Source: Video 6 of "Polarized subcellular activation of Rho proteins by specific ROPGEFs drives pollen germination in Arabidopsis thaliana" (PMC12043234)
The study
ROPGEFs switch on ROP GTPases, signalling proteins involved in polar growth. The authors film tagged ROPGEFs in living pollen grains on germination medium in vitro, and use mutants to test what individual ROPGEFs do in pollen germination.

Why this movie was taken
It belongs to a set of altered ROPGEF constructs used to ask which parts of the protein affect where it is found. Here GEF8 lacks its variable N-terminal region (GEF8ΔN). It is fused to the yellow fluorescent protein mCitrine and expressed from the GEF8 promoter in wild-type (Col-0) plants. Yellow shows where the truncated protein is; there is no other marker. Single panel, confocal microscopy, 41 frames, 30 s apart. The printed clock runs from -15.0 to 5.0 min; zero is a reference frame chosen by the authors, not the start of the experiment. Scale bar 10 µm.

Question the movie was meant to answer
Where in the pollen grain is GEF8 without its N-terminal region, and does its distribution change over time?

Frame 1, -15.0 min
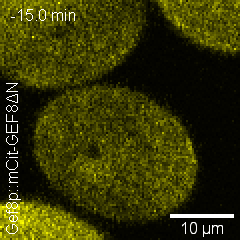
The cell at the centre is a hydrated Arabidopsis pollen grain, a large vegetative cell that carries the sperm cells and can grow a tube to deliver them. To germinate, it must choose one site on its plasma membrane and direct secretion and actin there. ROP GTPases organise this polarity. ROPGEFs activate them through the catalytic PRONE domain, which exchanges GDP for GTP, while the variable ends flanking it are thought to have regulatory roles (PMC3871813). In the companion movie of full-length GEF8, a cortical strip comes and goes on the flank where the tube later emerges. GEF8ΔN keeps PRONE but lacks the N-terminal region, so the movie asks whether that region is needed for this recruitment.

At -15 min the grain is ungerminated, a smooth ellipse about 25 µm long with no bulge. mCit-GEF8ΔN fills the cytoplasm in a fine, grainy spread, as expected of a mostly soluble protein. A small dim pocket probably marks a vacuole or other organelle that excludes it, and a patch about 30% brighter than the grain average lies next to it, perhaps organelle-poor cytoplasm or the vegetative nucleus. One flank carries a slightly brighter strip at its edge, but it is barely above the noise, so I would not yet call it a polar domain. Neighbouring grains also look diffuse; their different brightness may reflect expression level or focal depth.

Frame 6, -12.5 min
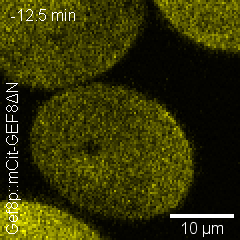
The grain is still ungerminated, and most mCit-GEF8ΔN remains in the cytoplasm, but a small fraction gathers at the cortex on one side and changes place. A thin strip, about 1.4 times brighter than the cytoplasm beneath it, is clearest at one end of the grain from -14 to -13.5 min. It weakens and spreads at -13 min, and by -12.5 min a strip lies some 8–9 µm further along the same flank. Because this contrast recurs in successive frames and exceeds anything elsewhere on the rim, the edge signal I first treated as near noise is more credible.

Either one patch moves along the membrane, or the first dissolves and a second forms. Both would suggest a mobile site rather than a fixed domain, though neither tells us how long single molecules stay bound. Remaining parts of GEF8, such as PRONE contacting ROP or the C-terminus, could give such weak binding. Wandering polarity patches are known from yeast Cdc42, a related GTPase. Slight changes in focus at the curved edge could also contribute. The dim pocket persists, so the cytoplasm has not been grossly rearranged.

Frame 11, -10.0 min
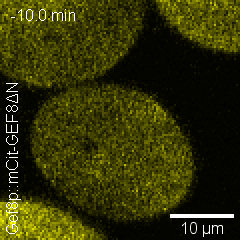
The grain still keeps most mCit-GEF8ΔN in its cytoplasm, but its weak cortical patch now lasts for several frames while creeping on along the flank. From -12.5 to -10.5 min a thin strip stays about 1.3–1.4 times brighter than the cytoplasm beneath it and moves roughly another 2 µm in the direction it had already taken, much more slowly than before. By -10 min it is shorter and weaker.

A patch that persists while it moves resembles a polarity site that has not yet been fixed. Probably the truncated protein retains some affinity for such a site, perhaps through PRONE binding ROP or through its C-terminus, whether or not it helps to build it. The final weakening could mean release, or the curved edge tilting out of focus.

The dim pocket also becomes less distinct, as does the brighter patch beside it, probably as organelles shift within the cytoplasm or out of the optical section. The grain outline shows no bulge, so there is no sign of germination.

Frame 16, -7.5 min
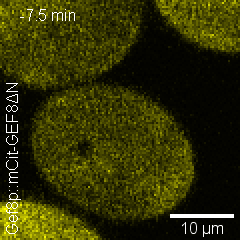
The grain loses its weak cortical excess of mCit-GEF8ΔN and goes back to a nearly even cytoplasmic spread, so the earlier patch did not mature into a polar domain. By -9.5 min the shoulder of the flank is no brighter at its edge than the cytoplasm beside it, and it stays so. Either the truncated protein could not hold the site or the site itself, probably a ROP domain, dispersed; drift of the curved edge out of focus remains possible.

A broad, mildly brighter zone lies toward one end of the grain, becoming slightly stronger, at about 1.2 times the grain average. It reaches several micrometres inward, so it more likely reflects more protein-accessible cytoplasm there, with fewer excluding organelles, than membrane recruitment.

The dim pocket becomes sharp again in almost the same place by -7.5 min. Its earlier fading was therefore probably a small movement relative to the optical section, not loss of the organelle. The outline remains smooth, with no tube emerging.

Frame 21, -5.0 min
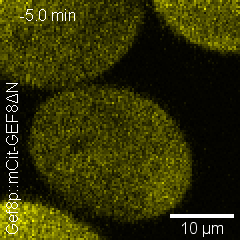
The grain still holds mCit-GEF8ΔN mainly in its cytoplasm, and no stable cortical domain forms. A thin edge brightening at the end of the grain near -6.5 min is not sustained, so I would not count it as recruitment.

The broader, mildly enriched zone at that same end persists throughout, making it a real regional difference rather than noise. It still extends several micrometres inward and grades into the rest of the cytoplasm, unlike a membrane-bound patch. The explanation I favour is still that fewer excluding organelles lie there; loose retention of GEF8ΔN by partners is possible. Without a free cytoplasmic marker, the movie cannot separate these, and it does not show that this end is the future germination site.

The dim pocket loses contrast and its border softens from about -6 min, consistent with the organelle or whole grain moving slightly through the optical section. The outline stays smooth, with no tube emerging.

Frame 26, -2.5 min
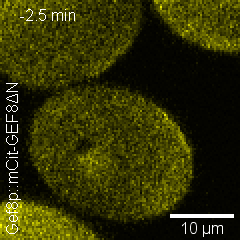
The grain recruits a small amount of mCit-GEF8ΔN to its cortex again, this time more convincingly. Nothing stands out at the flank until -3.5 min. At -3 min a thin strip 7–8 µm long appears along the shoulder of the flank, about 1.6 times brighter than the cytoplasm beneath it, the strongest cortical signal so far. By -2.5 min it is somewhat weaker, about 1.4 times, but no shorter, and it has slid a few micrometres along the edge. Soluble protein alone should not exceed the cytoplasm at the edge, so the truncated GEF8 probably keeps some membrane affinity, through PRONE binding ROP or its C-terminus. The recruitment site forms within 30 s and is still mobile, though a focus shift could exaggerate its sudden rise.

Inside the grain, the brighter patch beside the dim pocket, which had faded after -10.5 min, becomes distinct again from about -3.5 min, while the enriched zone at the end becomes slightly less distinct. Cytoplasm and organelles are probably rearranging, or moving through the optical section; the pocket sharpens by -2.5 min. The outline remains smooth, without a tube.

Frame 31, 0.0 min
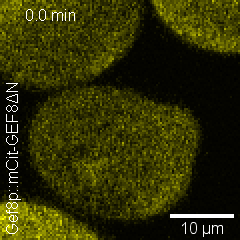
The grain germinates: its wall yields at the shoulder of the flank, and a blunt bulge about 10 µm wide at its base pushes out. The flank swells by only about 0.4 µm by -0.5 min, then advances about 2 µm in the next 30 s. This speed suggests turgor driving cytoplasm through a locally weakened wall, probably prepared by earlier secretion, as proposed for Arabidopsis pollen (PMC4404733). Clock zero therefore seems to mark emergence.

The bulge forms on the stretch of flank where mCit-GEF8ΔN had marked the cortex. The strip persists there from -2.5 to -1 min at about 1.3–1.4 times the cytoplasm, sliding a few micrometres along the edge and partly back, so that it straddles the future bulge rather than sitting exactly on its centre. It is nearly gone at -0.5 min. The recruitment was weak and mobile, but it preceded outgrowth in that region. Truncated GEF8 probably retains some affinity for that domain, perhaps through ROP or partners, while native ROPGEFs in this wild-type grain can supply polarity. At 0 min the protein fills the bulge at cytoplasmic levels, without a clear cap; rapid membrane stretching or a tilted edge could hide a faint one.

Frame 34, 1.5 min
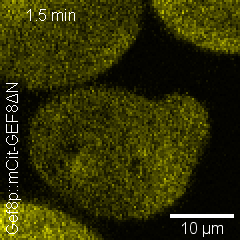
The grain completes its first burst of outgrowth and then nearly stalls. The bulge advances about 2 µm more between 0 and 0.5 min and gains a distinct notch on one side where it meets the grain, but barely extends by 1.5 min. Turgor probably drove the quick push, which slowed as the wall took up the load; sustained tip growth would then need targeted secretion. In other work, Arabidopsis pollen also makes a slow, rounded bulge before rapid tip growth (PMC4404733). mCit-GEF8ΔN stays confined within the bulge, so the plasma membrane remained intact.

The truncated protein enters the bulge with the cytoplasm, at about 1.0–1.1 times the level in the grain, and forms no clear cap at its front. With expansion now slow, rapid stretching is a less likely reason for the missing cap, although a tilted edge remains possible.

Deeper in, the brighter patch and the dim pocket beside it shift together by about 1–2 µm away from the bulge between 0.5 and 1.5 min. Contents are therefore being rearranged inside the grain after the burst, not simply drawn into the outgrowth. A broad, mildly richer zone behind and beside the bulge probably reflects the same uneven packing of organelles rather than membrane recruitment.

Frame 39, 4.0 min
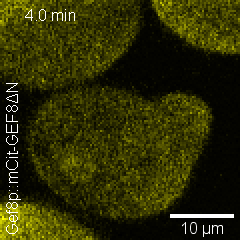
The grain pauses after its first burst: over 2.5 min the bulge advances by only about 0.7 µm, close to the limit of what can be measured here, and keeps its blunt shape and side notch. The wall now probably carries most of the turgor load, and no fast tip growth has begun.

mCit-GEF8ΔN still shows no sustained cap at the front of the bulge; brief brighter stretches at the edge do not last from frame to frame. Because the bulge is nearly still, stretching can hardly explain this. The truncated protein probably binds the apical membrane too weakly to accumulate, while native ROPGEFs could support polarity.

Deeper in the grain, the protein-rich patch beside the dim pocket drifts about 1 µm further from the bulge until about 2.5 min, then shows as a rounded body about 4–5 µm across, clearest at 3 min and still present at 4 min. Its size and shape make the vegetative nucleus a possibility, although organelle-poor cytoplasm would look similar without a nuclear marker. The dim pocket fades after 3 min, so internal contents are probably still shifting. The broad richer zone behind the bulge persists.

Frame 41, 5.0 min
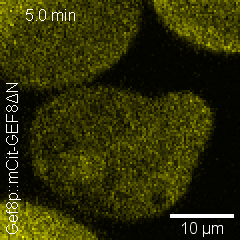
The grain stays in its post-emergence pause while its interior keeps shifting. The bulge front moves by little more than the measurement limit and keeps its blunt shape and notch, so sustained tip growth has not begun by the end of the movie.

The rounded, protein-rich body moves roughly 2 µm toward the middle of the grain. This mostly reverses its earlier retreat from the bulge, so it looks more like back-and-forth movement of cytoplasm, or a change of section, than the start of nuclear migration. If it is the vegetative nucleus, entry is not yet expected: in other work the male germ unit enters after rapid tip growth has begun (PMC4404733).

mCit-GEF8ΔN still fills the bulge at about 1.2 times the grain level, without a cap. Across the movie it stays mostly cytoplasmic, apart from a weak, mobile, intermittent cortical strip that lies near the future germination site before emergence. Full-length GEF8 in its companion movie is also mostly cytoplasmic with a wandering strip before emergence, but becomes about 1.7–2 times brighter in the emerging tube than in the grain. The N-terminal region is therefore not essential for early cortical visits, and may matter more for enrichment in the outgrowth; one grain of each cannot settle this.

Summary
To germinate, a pollen grain must turn one patch of its cortex into an outgrowth site. ROP GTPases, switched on by ROPGEFs, help to direct secretion and actin there, while turgor pushes the weakened wall outward. In this grain, mCit-GEF8ΔN stays mostly cytoplasmic throughout. From -15 to -10 min a weak cortical strip, at best about 1.4 times brighter than the cytoplasm beneath it, changes place along one flank over roughly 10 µm, then vanishes by -9.5 min. It returns at -3 min as a strip 7–8 µm long on the shoulder of that flank, slides a few micrometres, lasts until -1 min and is nearly gone at -0.5 min. The flank swells slightly by -0.5 min, then bulges about 2 µm further by 0 min and another 2 µm by 0.5 min. The bulge then nearly stalls, gaining only about 1 µm by 5 min, probably because the wall takes up the load. The truncated protein enters with the cytoplasm but builds no clear cap. Native ROPGEFs probably supply polarity in this wild-type grain. A protein-rich patch beside a dim pocket, present from the start, fades, returns, and rounds up after emergence.

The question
GEF8ΔN is mainly spread through the cytoplasm, and its distribution changes only modestly. A weak, mobile cortical strip comes and goes, and its last appearance, from -3 to -1 min, overlaps the germination site. After emergence the protein fills the bulge at about 1.0–1.2 times the grain level, without a sustained cap. In the companion movies, full-length GEF8 also shows an intermittent, moving strip before emergence, but its emerging tube is about 1.7–2 times brighter than the grain, and GEF8 without its C-terminal region reaches about 1.5–1.6 times with a brighter rim. Losing the N-terminal region therefore does not abolish early cortical visits in this grain; the clearest difference is weaker enrichment in the outgrowth. Each movie shows one germinating grain in one section, at unmatched growth and expression, so a causal role for the N-terminal region remains an inference that needs many grains.

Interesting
1. The cortical strip moves before it fades, and it fades just before the bulge emerges. GEF8ΔN may follow a wandering ROP domain that disperses or changes at that moment, or the edge may tilt. The full-length movie also lacks a strong strip in the last minute, which makes a defect specific to the truncation less likely. Confidence in the movement is moderate, in the cause low. Imaging GEF8ΔN with a ROP activity sensor and a membrane marker in fast z-stacks, across many grains, would test this.

2. The bulge advances about 4–5 µm within a minute and a half, nearly all between -0.5 and 0.5 min, then gains only about 1 µm in the next four and a half minutes. Slow rounded bulging before tip growth is known in Arabidopsis pollen (PMC4404733), and a turgor-driven burst could start it. The kinetics are fairly certain in this grain, the mechanism less so. Longer movies with osmotic shifts, secretion inhibitors and wall or vesicle markers could separate these stages.

3. The protein-rich patch retreats 2–3 µm from the bulge between 0.5 and about 2.5 min, appears as a rounded body 4–5 µm across at 3 min, and returns about 2 µm by 5 min. It could be the vegetative nucleus, implying that GEF8ΔN enters nuclei, or organelle-poor cytoplasm; its back-and-forth movement does not show migration into the tube. Confidence in its identity is low. A nuclear marker, a free fluorescent protein and full-length GEF8 would distinguish these.

